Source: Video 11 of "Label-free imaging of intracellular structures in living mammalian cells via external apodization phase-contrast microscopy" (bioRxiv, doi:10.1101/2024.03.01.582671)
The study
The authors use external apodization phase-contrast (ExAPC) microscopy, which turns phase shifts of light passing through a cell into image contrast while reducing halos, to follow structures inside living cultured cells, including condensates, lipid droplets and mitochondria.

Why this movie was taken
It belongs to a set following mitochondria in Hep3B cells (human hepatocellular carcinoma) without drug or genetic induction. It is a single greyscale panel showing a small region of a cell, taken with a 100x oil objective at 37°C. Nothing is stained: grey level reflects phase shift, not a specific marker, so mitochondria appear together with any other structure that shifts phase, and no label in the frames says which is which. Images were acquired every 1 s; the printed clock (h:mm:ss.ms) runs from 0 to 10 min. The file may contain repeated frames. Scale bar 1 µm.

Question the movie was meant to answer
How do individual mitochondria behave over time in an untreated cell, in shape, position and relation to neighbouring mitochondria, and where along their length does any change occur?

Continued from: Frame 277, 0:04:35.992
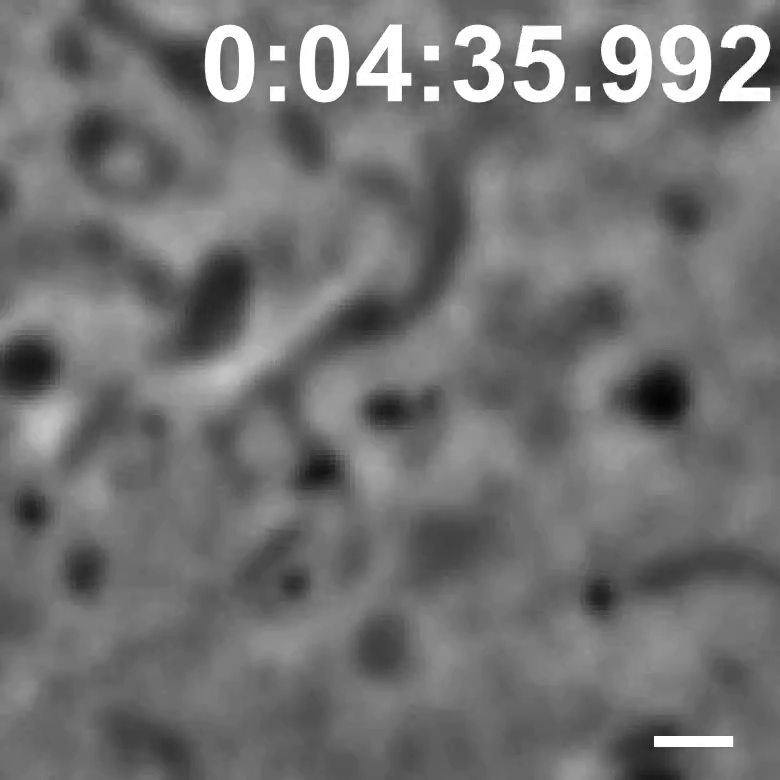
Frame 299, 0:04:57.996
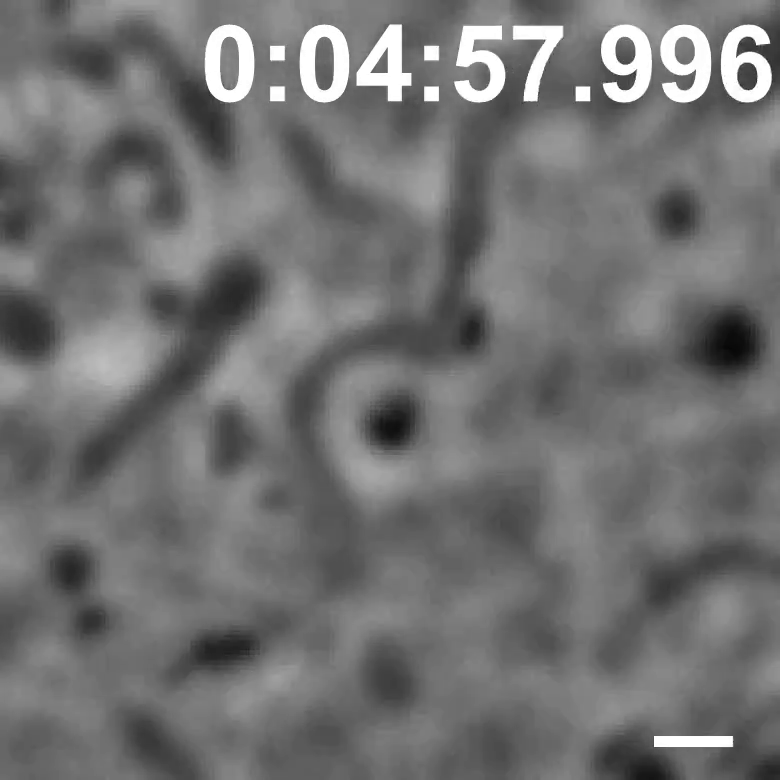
The Y-shaped network appears to lose its side branch, the strongest candidate division on this network so far. The curved stub left at the branch base still meets the junction at 278-284 s. A pale gap opens there by 286 s, a small dense body reaches the stub's free end at about 284-288 s, and by 296-298 s a rod about 0.8 µm long lies clear of the network. Another dense body briefly bridges the gap at 290 s. Drp1-driven fission at the branch base would fit, but a neck too thin to see, or the stub retracting while another body takes its place, cannot be excluded.

The network's main path straightens by 284 s, then bends sharply from 288 s. Its lower arm becomes clear again and by 298 s arches around a dense round body without a break, so the earlier fading was not a cut. Opposing cytoskeletal pulls could make such a corner. The two-lobed body proves to be at least two organelles: a small one appears to leave it and reaches the corner by 298 s, where the path narrows but remains continuous.

The cup-shaped mitochondrion is probably still one organelle, so last interval's candidate division there looks wrong. By 280 s a tail again runs from the thick rod, and at 298 s head and tail form a straight, tapering mitochondrion about 2.9 µm long. Tail thinning or defocus is likelier than separation and quick refusion.

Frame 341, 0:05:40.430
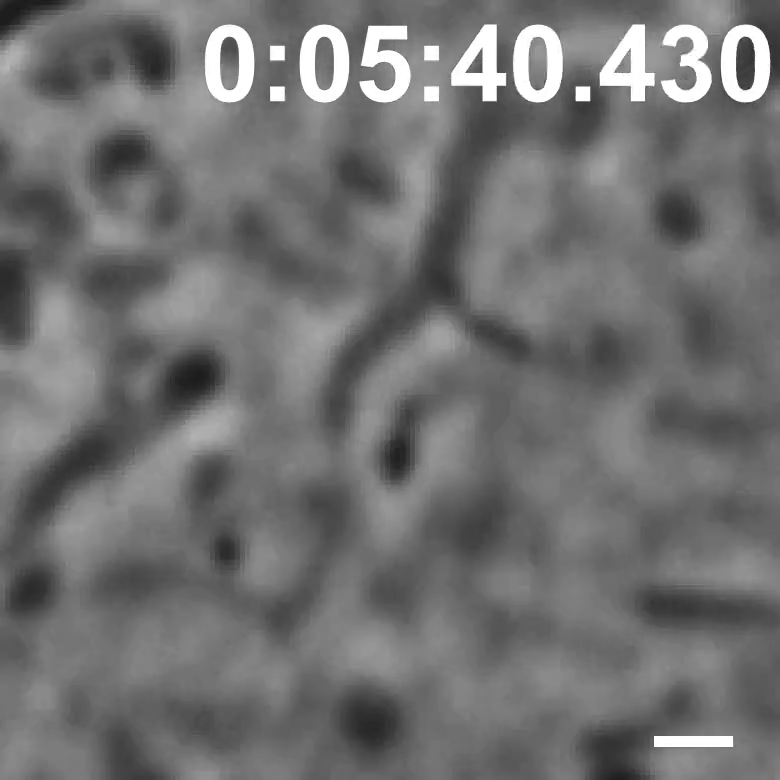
A separate slender rod appears to dock on the Y-shaped network's bend. The sharp corner first relaxes into an S-curve by 312 s. At 334 s a thin rod lies free in the cytoplasm below the bend; at 336 s one has come close, with a clear gap still between them; by 338 s its tip meets the tubule's side as an arm about 1.3 µm long, and by 340 s it has pivoted about that contact. An incoming organelle therefore fits better than a tubule drawn out of the network. It could be a small mitochondrion beginning end-to-side contact, or an elongated endosome; no merging is shown, and its identity between samples is probable rather than certain.

The network's upper path stays continuous. Its lower arm pales beside the dense body and reappears below it, so a cut there is not established. That body changes from round to teardrop-shaped, so it is either deformable or more than one organelle. A dense rod meanwhile passes the lower arm, changing shape, and leaves without evident fusion or division.

The cup-shaped mitochondrion bends by 312 s, then straightens. A pale chain of material touches its head and then clears. By 340 s its compact head joins the tail through a paler neck, a possible constriction, but not a demonstrated division. Nearby, a C-shaped organelle closes into a ring by 320 s, then becomes densest on one side, perhaps a curled mitochondrion shifting its contents or tilting.

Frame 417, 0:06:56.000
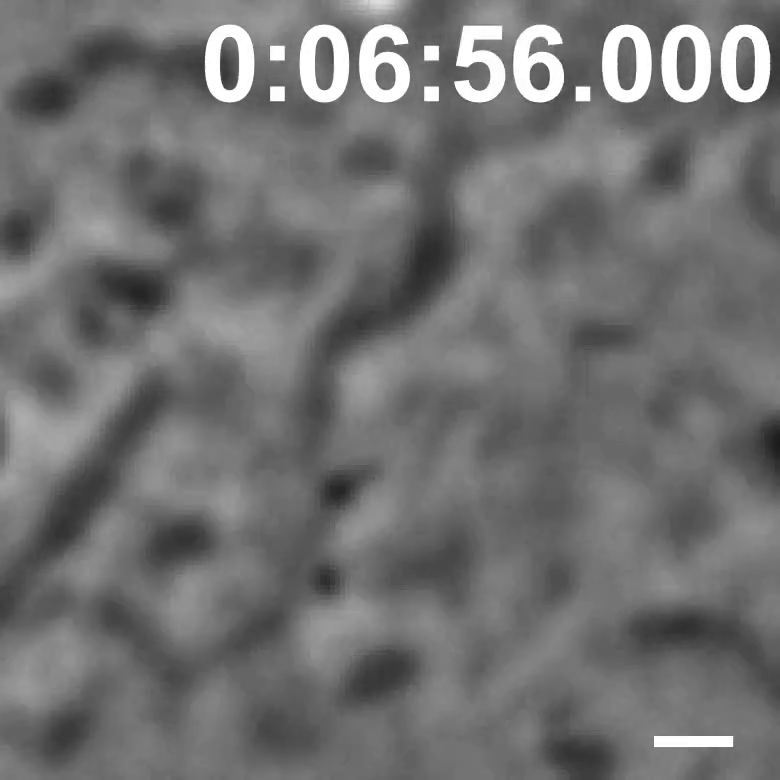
The cup-shaped mitochondrion redistributes its bulk along its length instead of dividing. Its head looks lumpy, then ring-like, at 352-364 s, through folding or an overlying organelle. By 378 s it is a thick S-shaped rod with no pale neck, so last interval's possible constriction led to no lasting division. A bulb at the tip returns at 392 s, then is gone by 404 s, leaving a straight, more even rod at 416 s. Membrane and matrix probably flow into the shaft as tension straightens it, though defocus or departure of an overlying body could contribute.

The slender rod leaves the bend of the Y-shaped network about 10 s after it arrived. It pivots on its contact until 344 s, looks shorter at 346 s, and at 348 s a dense streak lies along the tubule instead; by 350 s both are gone. It probably slid along the tubule and away, so this was transient docking; merging cannot be ruled out, but no branch remains. The lower arm runs unbroken past the dense body at 352-364 s, arguing against the earlier cut.

Dense bodies then cross the bend at 378-390 s, making it look looped or swollen, and at least one moves clear at 384 s. The thick, dense stretch just above the bend from 392 s may likewise include an overlying organelle, though folding could contribute. Several small dense bodies gather along the lower arm by 404 s. It pales among them, but division is not established.

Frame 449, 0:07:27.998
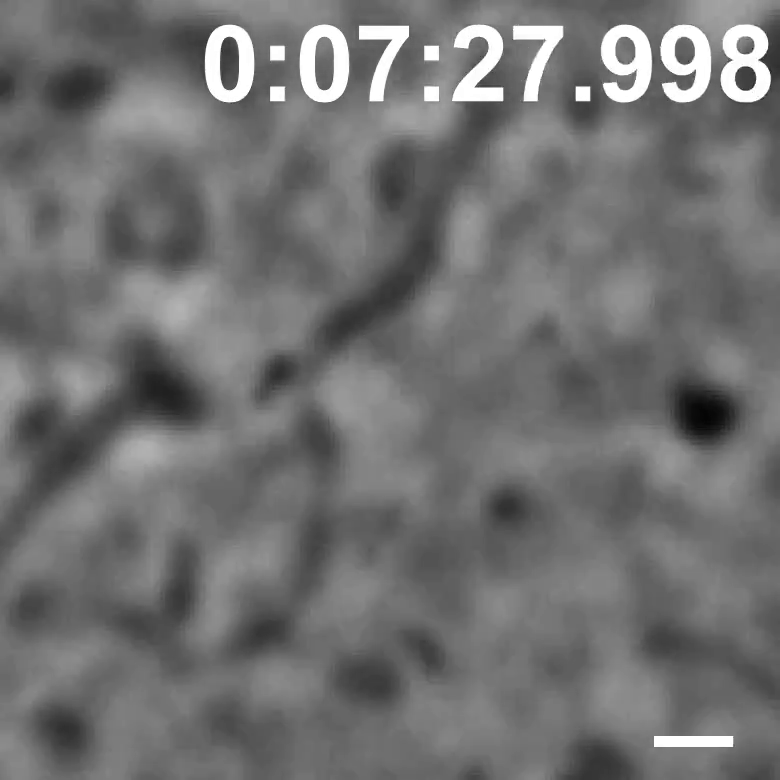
The Y-shaped network may be dividing where its upper tubule meets its lower arm, probably close to the earlier end-to-side junction. The lower arm runs unbroken from this lower bend to the tail at 428 s, so the earlier paling was not a cut. A small dense body beside the arm then travels about 1.7 µm to the bend between 432 and 436 s, fitting motor transport, perhaps of a lysosome. The path thins there by 440 s. The body shifts slightly aside at 442-446 s and is back against the upper tubule's end at 448 s, when a pale gap separates that tubule from the lower arm. Drp1-driven fission would fit, and lysosomes accompany some mitochondrial divisions in other cells [PMC8429648], but reversible thinning or defocus remains possible until the parts move independently. The dense stretch above meanwhile evens out along the upper tubule.

The cup-shaped mitochondrion again gathers bulk at its tip. It bends by 432 s, becomes two swellings joined by a thinner neck at 436 s, then carries a dense T-shaped head by 444 s. A slender body approached from above at 436 s, so end contact, possibly early fusion, is likelier than a new branch, though overlap would look alike.

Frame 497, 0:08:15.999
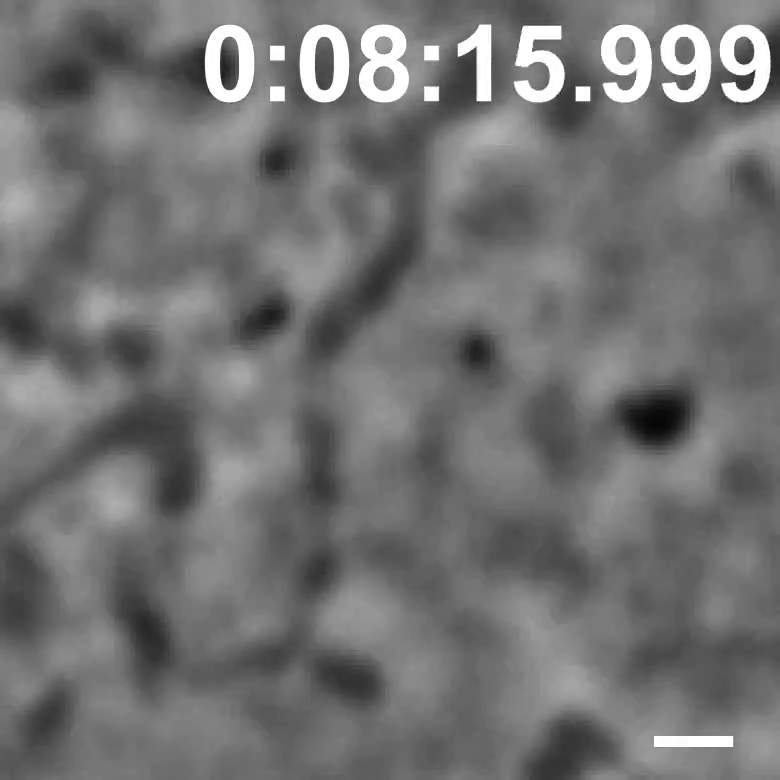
The cup-shaped mitochondrion reaches toward the network with its free end, then curls it into a hook. The small dense body that had been at the network's bend moves onto the cup's tip by 450-452 s, and the head then extends about 1 µm, coming up against the network's lower arm by 462-464 s. By 472 s the body sits apart and the head bends downward, becoming a smooth hook by 480 s that persists at 496 s. The body may have pulled or steered the tip and then released it, though motors acting directly on the mitochondrion would look similar. The upper part of the T resolves into a separate oval organelle by 488 s, so my early-fusion idea now looks wrong; overlap or transient contact fits better.

The Y-shaped network's candidate division weakens: the gap at the bend closes at about 458 s, reopens by 462-472 s, and a thin path is traceable again at 476-494 s, paling by 496 s. Reversible thinning or defocus is likelier than a cut, though quick refusion remains possible. The lower arm meanwhile gathers into two thickenings about 1.5 µm apart, still joined by a clear thinner strand at 496 s and to the lower tail. This looks like early beading of one tube, without fragmentation.

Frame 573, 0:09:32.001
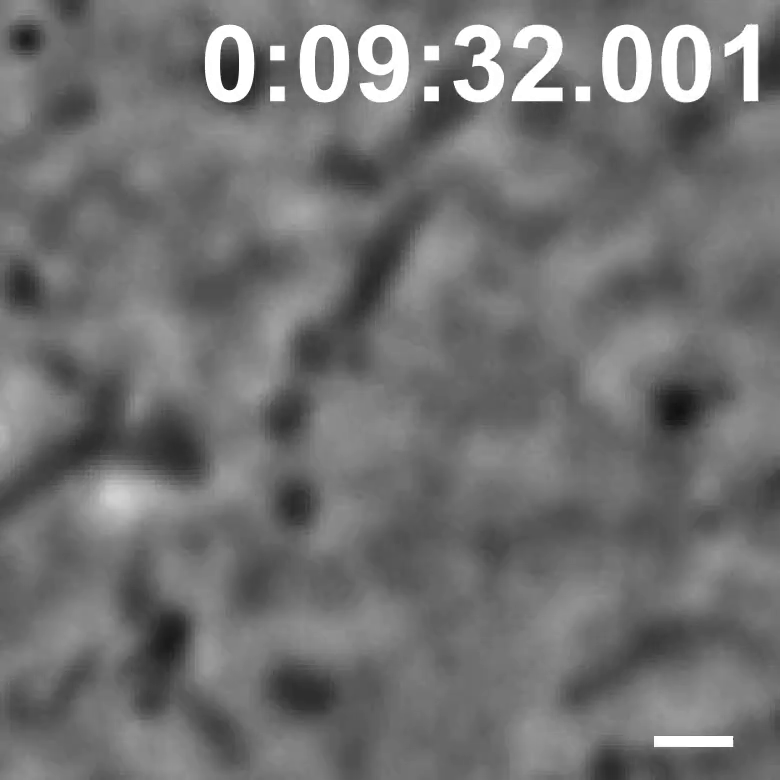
The lower arm of the Y-shaped network turns into a string of beads, the strongest sign yet that this path is breaking up. The two lower beads are the same two thickenings the arm already carried, followed in place as the strand between them thins; it is clear to about 510 s, lost by 526-534 s, hinted at again around 550-562 s and lost by 568-572 s. The arm's link to the lower tail also fades from about 520 s. By 572 s three beads, each about 0.5 µm across, sit roughly 1 µm apart, the uppermost at the tubule's end. Because they formed from the arm itself, separate organelles lining up on one track is now unlikely. Pearling, in which tension gathers a tube's contents into beads while its outline stays continuous and which is often reversible [PMC13627768], fits the returning neck; Drp1-driven fission could follow or account for the gaps, and defocus may hide thin necks. The upper tubule stays unbroken.

The cup-shaped mitochondrion loses its hook by 508 s as other bodies crowd it. Its shaft and head look separated at 534-548 s, but form one smooth arch at 560 s, arguing against lasting division. By 572 s the shaft meets an upward spur beside the head; contact with the neighbouring oval organelle is likelier than a proven branch or fusion.

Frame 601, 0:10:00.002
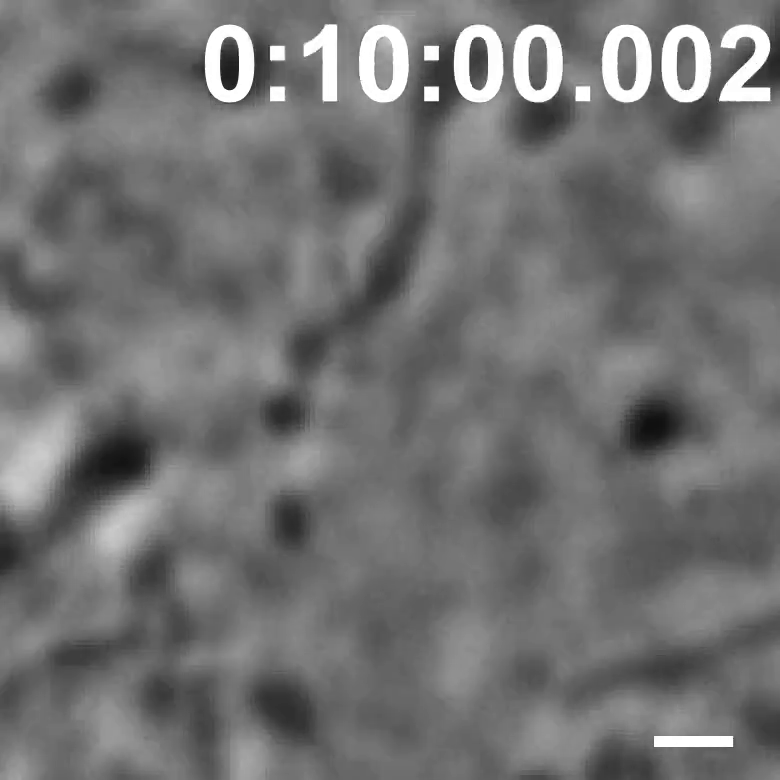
The lower arm of the Y-shaped network remains beaded to the end, so this is a lasting change, though division is still unproven. The bead below the tubule's end still joins it through a thin neck, and the tubule itself bends into a smooth S without breaking, which favours pearling there. No link to the lowest bead is traceable throughout; it changes shape while its spacing from the bead above varies between about 1.0 and 1.5 µm, suggesting partial independence. Fission, or a neck too thin to detect, would fit. A short chain below it at 574-582 s soon disappears.

The cup-shaped mitochondrion loses its upward spur by 576 s, showing one smooth arch and weakening the idea of a branch or fusion. Its tip then draws back about 0.7 µm, and bulk gathers in a dense, club-shaped head by 596-600 s. Released tension or a pull along its shaft could drive this, with tilt contributing. Across the movie, many contacts were brief; the tip-to-side joining of the central mitochondrion and the slender tubule is the one that lasted for minutes before its lower arm beaded.

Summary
In this untreated Hep3B cell, the main event is a probable end-to-side fusion. The central mitochondrion's free tip touched the side of the slender tubule at about 92-94 s, let go, and touched again at 108-112 s. By 118-130 s the two formed a three-armed junction, the third arm being the tubule's own lower end. The upper link paled at 152-168 s, then read as continuous from about 170 s while the arms moved together. The side branch lengthened from about 1.3 to 2.5 µm at 214-232 s, then faded, and its remaining stub appeared to separate at 286-298 s. The path through the junction held for minutes, narrowed at the lower bend at 440-448 s, closed and reopened, and the arm below gathered into beads that lasted from about 520 s to the end. Meanwhile the neighbouring thick-headed mitochondrion opened into a cup, straightened by 416 s and ended club-headed, without proven division. Other contacts, including an end-to-end joining at 52 s and a rod docked at 338-348 s, were brief. Cytoskeletal motors and membrane tension probably drive the reshaping; neither is visible.

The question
The movie answers this partly. It shows bending, reversible calibre change, many brief contacts and one lasting joining, of a tip to another mitochondrion's side. Calibre changes are clearest at the cup's free end (240, 416 and 600 s). Later change centres on the network: branch loss at the junction, thinning at the lower bend, probably close to the old junction, and beading of the arm below. Division is a candidate at the branch base and among the beads, but necks too thin to see remain possible. Without a matrix marker or focal series, true continuity, organelle identity and tracking across intervals remain uncertain.

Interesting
1. The tip touched, released and touched again before a lasting junction formed. I am fairly confident of the joined shape and joint movement, less so of matrix continuity. Photoactivating one mitochondrion's matrix would show when contents pass; mitofusin or OPA1 loss would test which step makes the contact last.

2. The beads grew in place from two thickenings of the arm, roughly 1.0-1.7 µm apart, and the neck between them seemed to return faintly at 550-562 s. Pearling is therefore likelier than separate organelles lining up, but fission may follow. Matrix photobleaching would test continuity; Drp1 imaging and loss would test whether fission machinery is needed.

3. A small dense body reached the network's bend at 436 s, just before the path thinned, then moved to the cup's tip as that tip extended. It might help remodel both, but one sequence could be coincidence. Imaging LAMP1, ER and a matrix marker over many events would test this.

